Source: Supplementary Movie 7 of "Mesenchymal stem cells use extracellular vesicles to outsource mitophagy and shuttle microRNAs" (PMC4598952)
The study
The authors grow human bone-marrow MSCs in culture, collect the extracellular vesicles they shed (exosomes and larger microvesicles), and test how macrophages respond to the cells and to the vesicles, in culture and in mouse lung.

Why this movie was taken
It is the drug-treated condition of a live imaging test of vesicle uptake. Vesicles from human MSCs stained with Cy5 were added to cultured macrophages that had been pre-incubated for 2 h with dextran sulfate (100 µg/ml), used as a nonspecific inhibitor of phagocytosis. The methods list macrophages from several mouse strains and the mouse line RAW 264.7; which was filmed here is not stated. Red is presumably the Cy5 vesicle label and green presumably marks the macrophages, but the paper does not name the green dye or give the colour code. Single panel, shown as a volume inside a wire-frame box. No clock or scale bar is visible in the frames supplied; frame interval and duration are not stated.

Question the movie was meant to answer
In macrophages pre-treated with dextran sulfate, where are the added vesicles found relative to the cells over time?

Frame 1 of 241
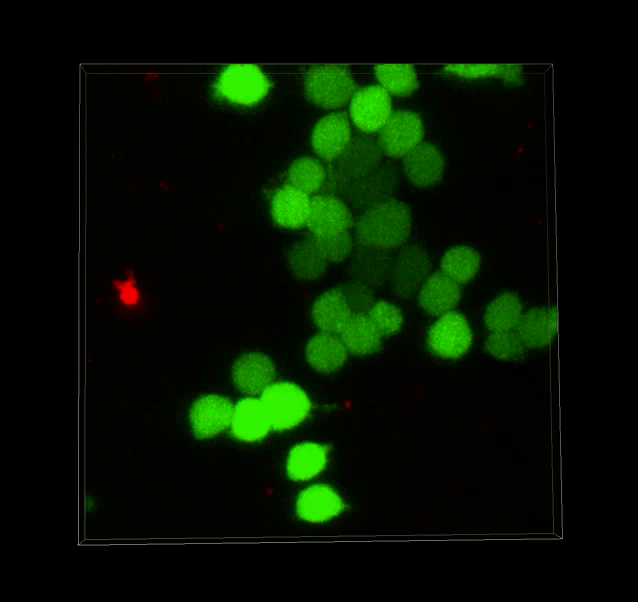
Macrophages capture particles by binding them with surface receptors, then pushing actin-driven membrane around them or folding it inward, and finally passing the cargo to endosomes and lysosomes. MSC vesicles are candidate cargo: exosomes are too small to resolve by light microscopy and microvesicles reach roughly a micrometre, so the visible Cy5 spots are probably large vesicles or clumps. Dextran sulfate is a polyanion known from other work to occupy class A scavenger receptors, which bind negatively charged ligands. The test is whether pre-treated macrophages still gather vesicles, or leave them outside.

At the start, the macrophages are mostly rounded and packed in clumps, with few spread edges. Rounding could reflect the drug, weak adhesion or the cell type, and this movie alone cannot say which. A few cells carry short points, and one extends a thin process that ends close to a Cy5 spot, without clear contact. Most Cy5 lies in the cell-free space, as sparse faint spots and one large, irregular aggregate far from any macrophage. No cell shows obvious Cy5 inside it, although the intense macrophage label could hide faint vesicles. The system therefore begins with vesicles available but largely unattached.

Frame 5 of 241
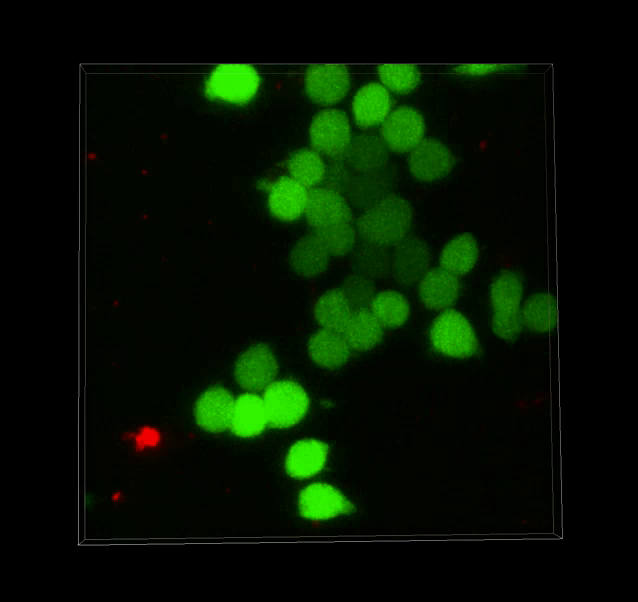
The vesicles remain free in the medium while the macrophages hold their places. The large Cy5 aggregate has moved more than three cell widths through cell-free space and turned, ending about one cell width from the lower clump without touching it. No macrophage reaches it, so fluid drift carrying an unanchored clump is the likeliest cause. The smaller spots are also rearranged, though they cannot be matched one to one.

The macrophages are clearly alive and remodelling their cortex: several round cells have become tapered, and the lowest one has broadened its point into a short protrusion. Dextran sulfate has therefore not frozen their shape, probably leaving actin active. The thin process seen earlier has lost its visible link to the cell, leaving a small isolated piece; it may have retracted and shed a fragment, or its tether may be too thin to see. The Cy5 spot near its tip is gone, with no sign of capture.

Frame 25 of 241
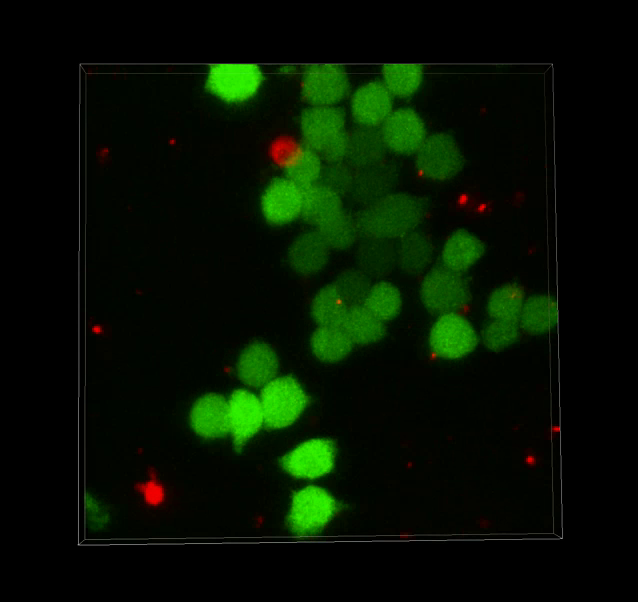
Some macrophages now hold Cy5 particles at or near their surface, so dextran sulfate has not abolished attachment. One spot stays with a cell in the central clump over most of the interval, and others persist at the edges of several right-hand cells while free spots keep changing position. Receptors not blocked by dextran sulfate, or simple sticking, could hold them. In this volume view, a spot over a cell may lie above, below or inside it, so uptake is not shown.

A speckled, elongated Cy5 body slightly larger than a macrophage appears beside the upper clump. One time point later a rounder body, with about half the area and half the signal, lies against a macrophage's edge and then overlaps it. It may be the same object turned or broken up, or a second one. Its size and dim centre suggest a labelled shell, perhaps a dye-stained dead cell or debris rather than one vesicle. Most of it remains outside the macrophage.

The original aggregate drifts about a cell width, then nearly stops, still untouched. Nearby macrophages extend short processes, one of which lengthens and withdraws, supporting active actin without capture.

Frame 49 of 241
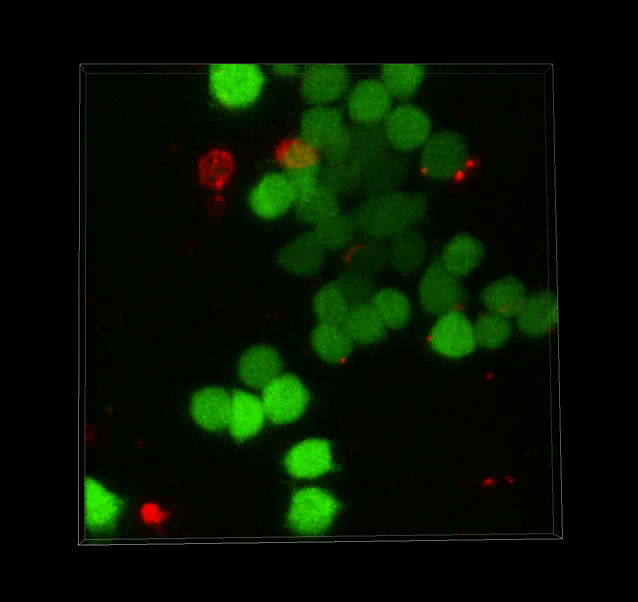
The macrophages are gathering more Cy5 material at their borders, so dextran sulfate still permits attachment. On the upper right, a macrophage meets two bright spots that had been loose in the medium; they stay at its edge while one swings around the other, as if the pair were loosely tethered. A lower central cell also gains and keeps a spot, whereas the spot over its neighbour disappears, by detachment, internalisation or movement out of view. Cy5 also forms thin curved streaks along some cell borders, probably material trapped or spread between membranes.

Beside the upper clump, a macrophage overlaps more of the large Cy5 body, which barely moves. The cell may be spreading over it, perhaps starting to engulf it, or merely sliding above or below it. Other large, speckled bodies drift through, strengthening the suspicion of stained debris or dead cells. A macrophage comes into fuller view near the original aggregate but does not touch it, and a lower-clump cell withdraws its point.

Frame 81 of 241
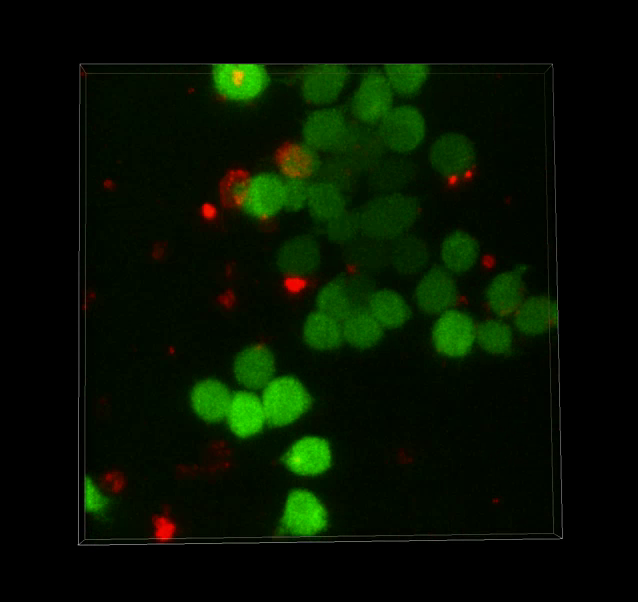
A macrophage beside the upper clump now appears to reach for Cy5 material, a possible sign of active capture rather than passive sticking. As a drifting speckled body nears, the cell pushes out a short process that opens, for a single time point, into a thin, cup-like flap on the facing side. The two then meet, and the body stops drifting while macrophage label spreads across part of it. This resembles an actin-driven phagocytic cup stalled or still incomplete, since much of the body stays outside. The same cell carried a ragged projection at the start with no cargo near it, so a chance meeting and overlap in depth remain possible. Such debris-like cargo may also use receptors that dextran sulfate does not block, so it says little about small vesicles.

A compact aggregate lodges under a neighbouring macrophage and stays, while that cell rounds up. Cy5 also appears abruptly within the top macrophage's outline and persists; it may have settled above the cell rather than entered. Attachment remains reversible or incomplete elsewhere: the upper-right pair stays at the surface, but the lower central cell's spot disappears. The original aggregate is still free.

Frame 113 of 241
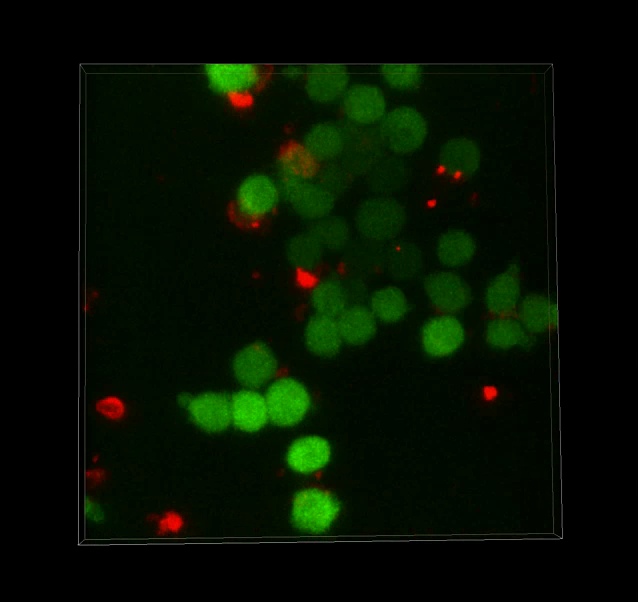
The macrophages keep holding Cy5 material at their surfaces without visibly taking it in. The bright Cy5 over the top macrophage slides to that cell's edge and now protrudes beyond it, so it was probably attached above or below the cell, not internalised. The compact aggregate near the upper clump likewise shifts across its macrophage, then rests between that cell and the central clump. Such sliding fits loose tethering, moved by cortical flow, cell motion or fluid.

The presumed phagocytic cup has not visibly closed. The macrophage that formed it stays round and, late in the interval, sits over its speckled cargo, which now shows as a crescent along the cell's lower side, so enclosure or simple overlap remains possible. The first large Cy5 body still half covers the neighbouring macrophage above, with no sign of sinking in.

Contact is still selective or chance-dependent. One compact aggregate drifts close past the lower clump without sticking, while a fainter spot lodges between two of its cells and stays. Another lower-clump macrophage extends a blunt protrusion away from nearby Cy5, showing continued cortical activity without capture.

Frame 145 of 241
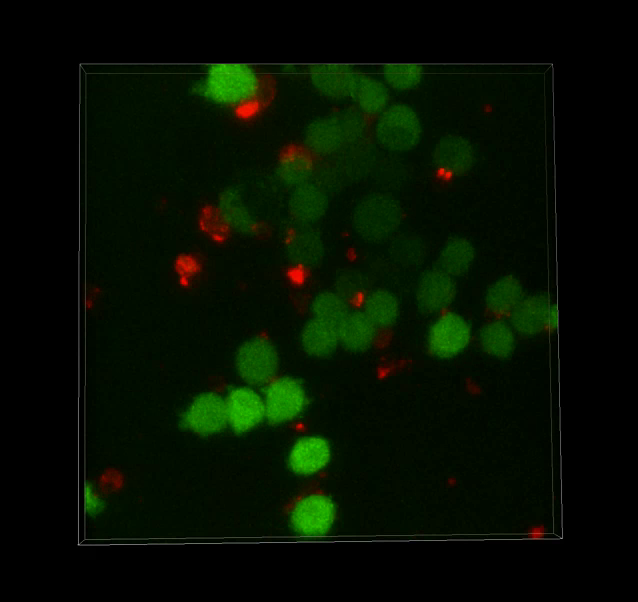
The first macrophage ruptures, and it is the one that had formed the presumed phagocytic cup. Its speckled cargo passes almost wholly behind or beneath the cell, then comes out again largely whole on the lower side, so the crescent was mostly overlap rather than enclosure. Soon afterwards the cell widens and dims in one time point and is empty in the next, leaving an oval remnant and scattered granules, with the cargo pushed to one side. This sequence suggests swelling followed by loss of cytosolic dye through a failed membrane; neighbouring cells keep their label, and the cause is not shown.

The first large Cy5 body now caps one side of its macrophage above instead of sinking inside. Loose attachment continues elsewhere. The compact aggregate shifts and partly returns, as if tethered, while the upper-right pair draws together but stays on the same cell's edge. New particles lodge within the central clump and just below the lower clump, and persist.

Lower-clump cells retract one protrusion, round up, then raise short, ragged projections, so cortical remodelling, probably actin-driven, continues without visible uptake. Binding without completed engulfment fits partial inhibition, but the rupture shows that cell death can also end a capture attempt.

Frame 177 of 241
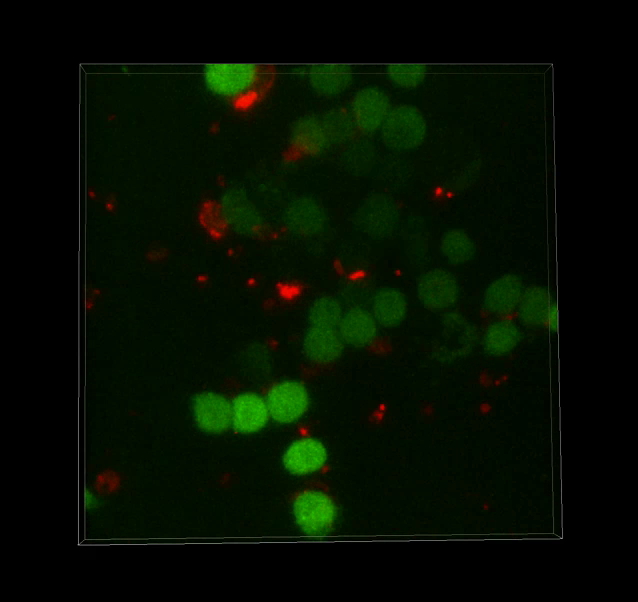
At least five more macrophages now rupture, while vesicle binding continues without clear uptake. The bright cell beside the right-hand cluster swells and dims in one time point and is empty in the next, leaving a ragged ring that persists, as when a failing membrane releases cytosolic dye but leaves organelles and membrane. Its neighbours stay labelled, which argues against bleaching. The upper-right macrophage empties in a single step to a faint arc. The cell under the first large Cy5 body, the cell beside the compact aggregate and the top cell of the lower clump also lose most of their label within one or two steps; death is likely, but less certain without a clear ghost. These steps stand out from the slow dimming shared by all cells, which bleaching or gradual dye loss could produce. Drug, light or culture stress could be responsible.

The upper-right Cy5 pair remains near the emptied cell's former edge, its two spots moving apart, as expected for material held outside. The compact aggregate and the first large body also outlast their macrophages, perhaps tethered to the dish, remnants or neighbours. Cy5 over the central clump shifts and ends outside it, so that apparent lodging was not stable capture. The spot below the lower clump stays put, and those cells become smoother and rounder, showing no engulfment.

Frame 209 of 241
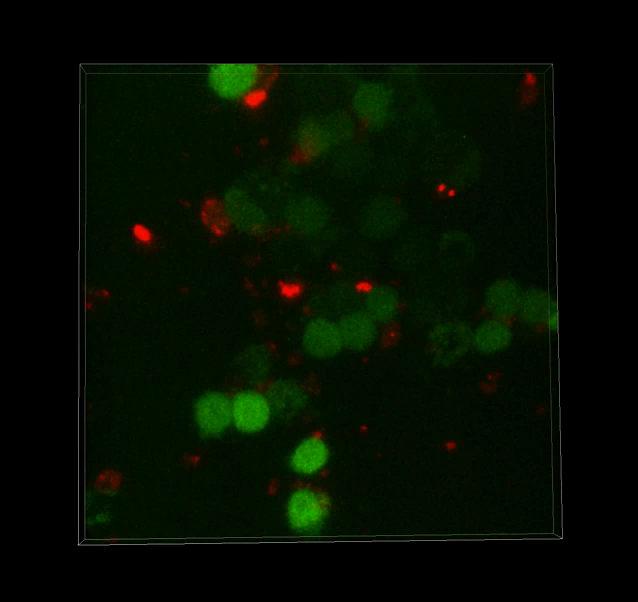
Membrane failure is now spreading through the macrophages one cell at a time, so fewer living cells remain to test for uptake. The right-hand cell of the bright lower trio first widens and dims, then in the next time point becomes a mottled remnant, while the neighbour touching it stays bright. Swelling before emptying also shows in a cell above the right-hand cluster, which ends as a faint ring, in the cell just below it, which vanishes late, and in upper cells that briefly become broad, pale discs. An upper central-clump cell fades early. Swelling followed by scattered, sudden losses fits osmotic lysis and leakage of cytosolic dye better than bleaching, although some cells may have detached. The faint round remnant above the trio strengthens the earlier suspicion of death there.

Cy5 stays mostly outside: the paired spots sit at the border of the upper-right ghost, the compact aggregate holds its place, and the speckled cargo still lies beside the remnant of the macrophage that formed the presumed cup. A bright, flexible streak folds and settles beside a central-clump cell. Speckled Cy5 newly overlaps the lowest macrophage, but too briefly to judge uptake. Cell death now competes with dextran sulfate as an explanation for the lack of engulfment.

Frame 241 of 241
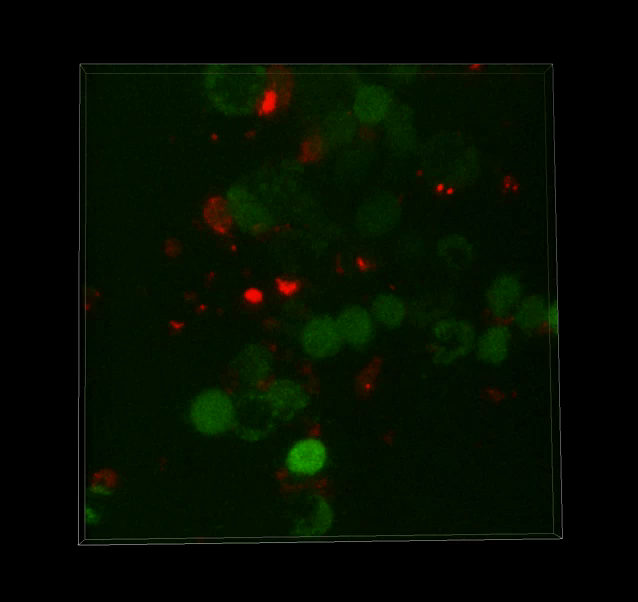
At least five more macrophages lose their label, and their emptying gives the clearest view yet of whether they hold vesicles. A cell beside the ruptured cup-former fades early. The lowest cell turns abruptly into a broad, dim disc and then a crescent, and the cell touching the first large Cy5 body empties soon after. Late on, the top cell becomes a wider, faint ring and the brightest lower-trio cell a hollow one, while its touching neighbour stays bright. This fits swelling and leakage of cytosolic dye in lytic death, cause unknown. In other work, macrophages dying by pyroptosis swell before their membrane ruptures (PMC6294780), but nothing here identifies that pathway.

The ghosts show no obvious Cy5 inside, which weakens the worry that bright cell label hid large particles, though faint vesicles could be missed or lost. The speckled Cy5 over the lowest cell cleared before it ruptured, and the top cell's aggregate remains outside. The first large body is left as a rounded patch where its macrophages were. The flexible aggregate leaves its central-clump cell, so that settling was temporary, while the paired spots, compact aggregate and presumed cup's cargo persist.

Vesicles thus end mostly free or surface-held. This fits blocked uptake, but spreading death leaves dextran sulfate's role unproven.

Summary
Macrophages take up particles by binding them with surface receptors, wrapping them in actin-driven membrane and passing them to lysosomes. Dextran sulfate is known from other work to compete for scavenger receptors (PMC3892557), which would remove one route of binding. Times are frame numbers, since no interval is given; each image is held for four frames, so the movie has about 60 time points.

At frame 1, rounded macrophages sat in clumps and most Cy5 was free. By frame 25, some cells held Cy5 spots at or near their surface, and by frame 49 more had collected, including a pair at an upper-right cell. Around frame 57, one cell raised a cup-like flap toward a speckled body and the two met, but the cup never visibly closed. By frame 129 the body had re-emerged from beneath that cell largely whole. Cells kept changing shape, so their cortex remained active.

By frame 141 that same cell had widened, dimmed and emptied, the first clear rupture. At least 17 macrophages, about half of those in view, had lost their label by frame 241. Cy5 ended mostly free, or beside living cells and remnants.

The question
The vesicle label stayed mainly outside the macrophages, either free in the medium or held at cell borders and between cells. Attachment was not abolished, and some of it was reversible. Frames 1 and 25 show the shift from free to partly attached label; frames 113, 177 and 241 show persistent outside or surface-held Cy5, and the ghosts at 241 contain no obvious large particles.

In the paper's companion uptake movie, whose legend mentions no inhibitor, a few macrophages gained about a dozen or more Cy5 puncta over their bodies within about 20 time points. Here roughly 35 cells together showed about a dozen at most in the time points counted. The contrast fits reduced uptake, but magnification and signal settings differ.

The movie answers the question partly. It locates large Cy5 clumps, but overlap in depth, bright cell label and unresolvable exosomes mean uptake of small vesicles cannot be excluded. Death confounds roughly the last two-fifths, and without a matched untreated field the drug's effect is unproven.

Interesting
1. Macrophages die one at a time, several swelling before they empty into ghosts while touching neighbours stay bright (frames 137–241). This suggests lytic death. All cells also dim slowly from the start while the signal between them rises, which could mean bleaching plus slow dye leakage. I am fairly confident of membrane failure in the clearest ghosts, but not of its cause. Propidium iodide, LDH release and gasdermin D cleavage could be measured, with controls omitting drug, vesicles or light.

2. Some Cy5 bodies approach or exceed cell size, with dim centres or speckles (frames 9, 49, 113). They may be stained dead cells, debris or vesicle aggregates, so total Cy5 may misrepresent vesicles. Confidence is moderate. A DNA dye, particle sizing, filtered vesicles and a dye-only control would help.

3. Macrophages bind particles without completing engulfment, as in the apparent cup at frames 57–133, whose cell then ruptured. Binding and closure may depend on different receptors or signals, or a failing cell may stall, but confidence is low. An actin reporter, a membrane dye and a pH-sensitive cargo label, with a viability dye and with and without drug, could separate a stalled cup from overlap or dying.

